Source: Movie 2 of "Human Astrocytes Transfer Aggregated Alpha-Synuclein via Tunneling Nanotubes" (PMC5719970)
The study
The authors give aggregated (oligomeric) alpha-synuclein, a protein linked to Parkinson's disease, to cultured astrocytes derived from human embryonic stem cells, and follow what happens to the protein, the organelles and the contacts between cells.

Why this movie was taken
It is one of the live recordings of neighbouring astrocytes after exposure. Cells received 0.5 µM Cy3-labelled alpha-synuclein oligomers for 24 h, were washed, and were then filmed. Red is Cy3, marking the alpha-synuclein; grey is a transmitted-light view of the cells. There is no membrane, actin or nuclear dye. Single panel. The methods give one image every 5 or 10 min; which applies here is not stated, and no clock is visible in the supplied frames. The scale bar appears to read 10 µm. A yellow arrow is the authors' mark. The paper does not identify the large bright round object.

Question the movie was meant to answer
How do the edges of neighbouring astrocytes, and any contacts between them, behave over time?

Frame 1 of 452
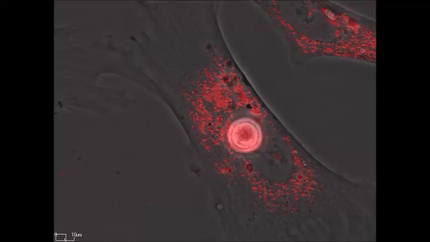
Human astrocytes spread in culture as thin, flat cells that touch neighbours through their margins and extensions. They also take up extracellular protein, normally passing it through endosomes to lysosomes for breakdown. Here they have had 24 h to take up Cy3-labelled alpha-synuclein oligomers, and after the wash the film asks how their edges and contacts behave while they carry that load.

The central astrocyte already holds many Cy3 puncta, packed around a clear oval that is probably its nucleus, with dark nucleolus-like bodies inside, and sparse toward the thin periphery. This pattern fits endosomes and lysosomes gathered near the nucleus, though no organelle marker confirms it, and Cy3 reports the label whether or not the protein is intact. A second loaded astrocyte lies across a cell-free gap. The central cell's margin facing that gap is smooth and concave, as expected of an edge under tension between adhesions, and no process visibly bridges the two loaded cells. On its other side the central cell has a second concave free margin. There a finger-like bay of bare substrate runs in between it and a thin, ragged, almost unlabelled sheet, which may be a neighbour's lamella or part of the same cell.

The large, ringed, Cy3-bright sphere beside the nucleus remains unidentified. It could be a rounded or dying cell lying on top, or engulfed material; this single view cannot separate them.

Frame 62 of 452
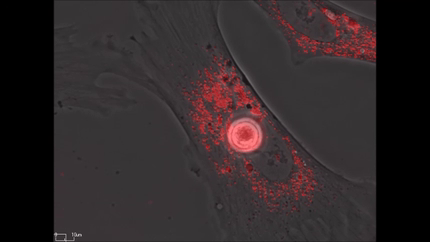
The astrocytes did not visibly change. Every margin, the nucleus, the ringed sphere and even individual Cy3 puncta keep their places. Endosomes and lysosomes in living cells normally jostle or travel within minutes, so such complete stillness probably means the movie is holding one time point. It should not be read as arrested traffic or as proof of stable contacts.

The view does resolve more of the architecture, through clearer image detail rather than growth. Fine parallel striations run along the central astrocyte's long axis and into its extension, probably actin bundles carrying tension between adhesions, though no actin dye confirms this. They fit the taut, concave margins on both sides of the cell. The thin sheet across the finger-like bay is striated too, so it is probably spread and attached, and the bay is a natural place to watch for edges opening or closing. No process yet bridges the two loaded astrocytes.

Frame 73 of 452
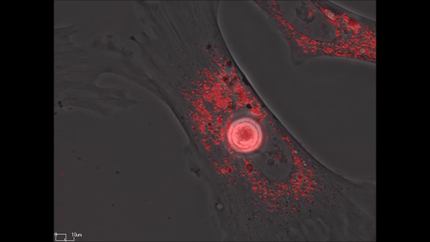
The astrocytes again show no visible change: both loaded cells keep their margins, and the Cy3 puncta around the central nucleus hold the same pattern one by one. Because living endosomes and lysosomes would be expected to shift between real time points, this still fits a held image and says nothing yet about edge dynamics or alpha-synuclein transfer.

The second loaded astrocyte does have a small pointed corner on its margin facing the gap, with concave edge on either side. Such a corner is probably an adhesion site where the cell's contractile tension is anchored. It is a place to watch for a protrusion, but it does not reach the central cell here.

A few Cy3 puncta overlie the central nucleus. They are more likely in cytoplasm above or below it than inside, though this view cannot settle their depth.

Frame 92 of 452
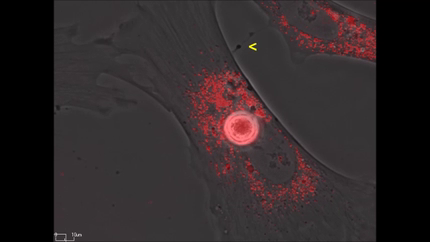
The two loaded astrocytes are now joined by a thin strand across the gap. It leaves the central cell's margin as a short stalk, carries a dark swelling at the arrow, continues to a fainter second swelling, and meets the second astrocyte where that cell's margin is drawn out to a cusp. It spans about 23 µm. A straight strand pulling a cusp is what a suspended tether under tension would look like, and tunnelling nanotubes are typically straight and run above the substrate (PMC9314668), though this view shows neither its height nor whether its ends are open.

The swelling shows no clear Cy3 at this magnification, but the authors' close-up of the same cells (Movie 3) places one small Cy3 punctum on it. Most of the swelling is unlabelled. A dark body that lay in the central cell's thin cytoplasm, about 15 µm from here, is no longer there; it may have moved into the strand, but that is a guess.

Real time has now passed: the Cy3 puncta have rearranged, which supports the held-image reading and shows that their compartments still move. The ringed sphere has shifted about 4 µm toward the far side of the nucleus, uncovering more of it, so it is not fixed there, though its identity remains open. The second astrocyte's pointed corner stays in place; the strand meets a different part of its margin.

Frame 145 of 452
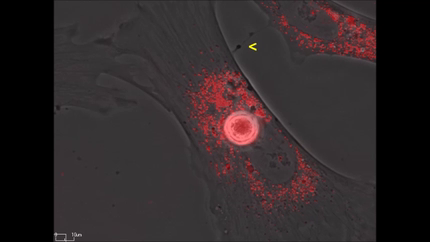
The astrocytes made no visible change. The strand with its two swellings, every Cy3 punctum and the ringed sphere hold their positions. Since these compartments had rearranged before the previous view, the movie is probably holding a second time point, so the strand's persistence here is not evidence that it is stable.

The hold does help with timing. If the two held images are consecutive acquisitions, a strand of about 23 µm came into view within one 5 or 10 min interval. Growth from one side would need roughly 2–5 µm per minute, and half that if both cells contributed. The central cell's margin moved by less than 1 µm over the same step, so the strand was probably not drawn out as this cell backed away. A strand that already existed above the focal plane is also possible: the close-up of the earlier time point shows a very faint straight trace across part of the gap, at a somewhat different angle. The movie therefore does not settle whether the strand is new.

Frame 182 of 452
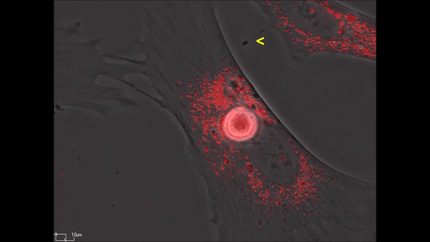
The dark body is travelling along the strand. It has left the central astrocyte's side and sits about 4 µm further toward the second astrocyte, while the fainter swelling ahead of it has advanced about 7 µm and nears the cusp on that cell's margin. Two swellings moving the same way at different speeds fit cargo, or membrane bulges, moving along the strand better than the growing tip of a single process. Mobile bulges of this kind have been seen on membrane nanotubes in other systems (PMC6627088).

The stalk back to the central margin is barely resolved here, but the close-up shows a thin line on both sides of the body, so the strand is still probably continuous. The close-up also shows a Cy3 punctum within the body. That is direct support for labelled protein riding on the strand, though not for an open channel.

On the opposite side, two new openings have formed next to the finger-like bay, leaving narrow dark strands of cytoplasm between them. Probably the thin cytoplasm there is retracting or thinning while adhesions hold, a known way for cells to leave bridges behind. Meanwhile Cy3 puncta have rearranged and the sphere has moved further off the nucleus, so real time has passed.

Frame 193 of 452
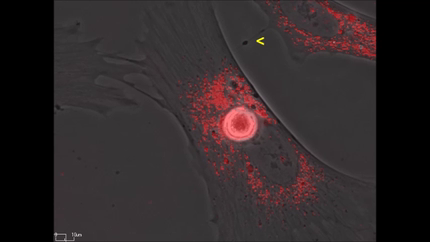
The astrocytes did not visibly change: the dark body, both facing margins, the strands to the thin sheet, the Cy3 puncta and the ringed sphere all keep their positions. This is probably a third held time point, so the stillness does not show that the dark body has stopped moving or that the remaining strands are stable.

The still view makes the shape of the contact clearer. The line ahead of the body is thicker and darker than the trace behind it, and it runs into a cusp on the second astrocyte's margin, so the strand is still pulling on that cell. One alternative to cargo transport remains: the strand could be detaching from the central cell and being drawn back, taking the body with it. The faint trace still running toward the central margin in the close-up argues against complete detachment at this point. If a strand remains behind the body after it reaches the second cell, transport along an intact strand becomes the better reading.

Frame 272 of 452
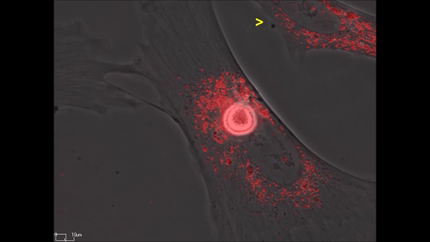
The dark body has crossed the gap and now lies at the second astrocyte's thin margin, where the strand had met it. No strand is resolved behind it here, but the close-up shows a thin, straight line still trailing from the body across much of the gap. That favours cargo moving along a strand over a strand recoiling with the body at its free end. The close-up also still shows a Cy3 punctum on the body, so labelled protein appears to have travelled with it. Fusion or uptake is not visible. The margin is no longer drawn out to a cusp, which suggests the strand now pulls less.

The body moved about 17 µm, further than in the previous step. If these are consecutive acquisitions, that is about 1.7–3.4 µm per minute on average.

On the opposite side, the opening next to the central cell has widened, and the dark strand along its outer edge now spans it as a long, straight cord, as expected of a thin bridge under tension. The narrower opening further out and the thin strand bordering it are no longer distinguishable, so these contacts are being remodelled. The rearranged Cy3 puncta and the sphere's further shift from the nucleus confirm that real time has passed.

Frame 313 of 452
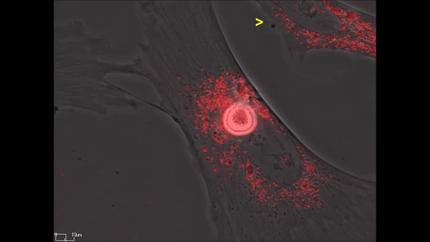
The astrocytes did not visibly change. The dark body stays at the second astrocyte's thin margin, the single opening beside the thin sheet keeps its outline, and the Cy3 puncta and ringed sphere hold their positions. As in the earlier holds, this is probably one time point repeated, so it cannot show whether the body has docked, been taken up, or is only resting there.

The still view does show that the central astrocyte's Cy3 load is not all in small puncta. A few larger, rounded compartments, roughly 2–3 µm across, lie beside the nucleus with Cy3 in them, and near the sphere puncta cluster around a darker, vacuole-like area. These are probably enlarged late endosomes or lysosomes, or clusters of them, which would fit material accumulating faster than it is degraded. Without a lysosomal marker or an untreated cell for comparison, that remains a guess.

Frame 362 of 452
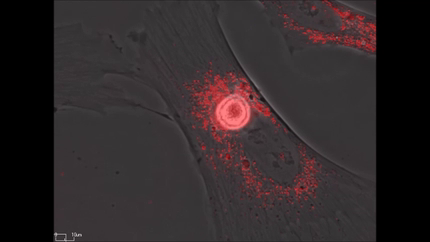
The dark body is gone from the second astrocyte's margin, and no strand clearly crosses the gap, so the visible contact has been lost. The second cell may have absorbed the body, or it may have detached or left focus. In the close-up the authors' arrow marks a Cy3 punctum just inside this cell, consistent with delivery. However, the cell already held many puncta of the same label, so this one cannot be proved to be the one that crossed.

On the opposite side, the opening beside the central cell persists with a clear rim, but the thin sheet's striated, ragged edge now covers its outer part. The cord that bounds it is shorter, lies further toward the bare substrate, and joins the central cell through a broader dark base. Probably a lamella is advancing into the opening while the cord still carries tension, so these edges both open and re-cover.

The ringed sphere has moved about 5 µm further, exposing more dark, nucleolus-like bodies. The larger Cy3 compartment beside the nucleus persists, now rounder, while surrounding puncta rearrange. That supports a long-lived, enlarged endosome or lysosome over a chance cluster, though not its identity. These changes mark another real time point.

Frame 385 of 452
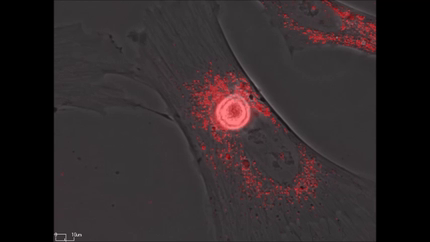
The astrocytes did not visibly change. Both facing margins, the partly covered opening and its cord beside the thin sheet, the ringed sphere and the Cy3 puncta all keep their positions, so this is probably another held time point. The gap is still empty, but that adds no evidence that the lost contact stays lost or that the new coverage is stable.

The still view does bear on what the dark body might have been. The central astrocyte contains dark, rounded bodies with little Cy3, one near its gap-facing margin beside the sphere and smaller ones scattered through its thinner cytoplasm. They could be lipid droplets or vesicles that received little of the labelled protein. The body on the strand looked similar, roughly 2–3 µm across and mostly unlabelled, with a single small Cy3 punctum on it in the close-up. It could therefore have been a Cy3-poor compartment with a loaded endosome or lysosome beside it, or a membrane bulge holding both. In neuronal cells, alpha-synuclein fibrils are transferred inside lysosomes through tunnelling nanotubes (PMC8291706), but similar appearance is weak evidence and no lysosomal marker is present here.

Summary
Human astrocytes take up extracellular protein and normally pass it through endosomes to lysosomes. Here, after 24 h of exposure, both loaded astrocytes keep dense Cy3 puncta around their nuclei throughout. The puncta probably mark endolysosomes, although Cy3 shows neither organelle identity nor whether the alpha-synuclein is intact.

The movie holds five time points, spanning about 20–40 min if they are consecutive 5 or 10 min acquisitions. At first (frames 1–91) no process is resolved between the loaded cells. From frame 92 a strand of about 23 µm joins them, with a dark swelling near the central cell and a fainter one ahead of it. By frame 182 both have moved toward the second astrocyte, by frame 272 the dark body has reached that cell's margin, and by frame 362 body and strand are no longer seen.

On the opposite side, a finger-like bay is present from the start. New openings lie next to it by frame 182, and by frame 272 one has widened, bounded by a taut cord. By frame 362 a striated sheet covers part of that opening, which stays open. The main margins hold their curves, so remodelling is confined mainly to thin edges.

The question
The main facing margins stay nearly in place, while a thin contact appears, carries a body across and is lost. The strand runs from margin to margin and pulls the second cell's edge into a cusp. The body advances about 4 µm and then about 17 µm. In this view it shows no clear Cy3, but the authors' close-up of the same time points (Movie 3) shows a small Cy3 punctum on it at each step, and a thin line still trailing it when it reaches the second cell. This fits labelled alpha-synuclein carried along a tunnelling nanotube-like strand from the central astrocyte toward the second. Recoil of the strand is less likely but not excluded.

The movie does not show an open channel, fusion or uptake, and the second cell's own Cy3 load prevents following the punctum inside it. A very faint earlier trace in the close-up leaves open whether the strand was newly formed. Without untreated cells, the movie cannot link this behaviour to alpha-synuclein.

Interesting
The ringed sphere, about 18 µm across, shifts about 13 µm relative to the nucleus, in the same general direction at every step, and progressively uncovers it. It could be a dying cell crawling or carried over the surface, or an engulfed body being transported. I am confident it moves, but not what it is. Confocal z-stacks with a membrane dye and a death marker would test this.

The thin cytoplasm beside the sheet opens and is then partly re-covered within a few time points. This could be ordinary lamellar ruffling, or retraction leaving strands that later reseal; I am fairly sure of the change, not the mechanism. Membrane and actin reporters in treated and untreated cells, with contractility inhibited, would help.

A rounded, Cy3-containing compartment beside the nucleus persists from frame 1 to frame 385 while small puncta rearrange. It may be an enlarged lysosome with slowed degradation, which is only a guess. LAMP1 labelling, a pH sensor and a cathepsin activity probe, alongside an intact-protein assay, would test it.

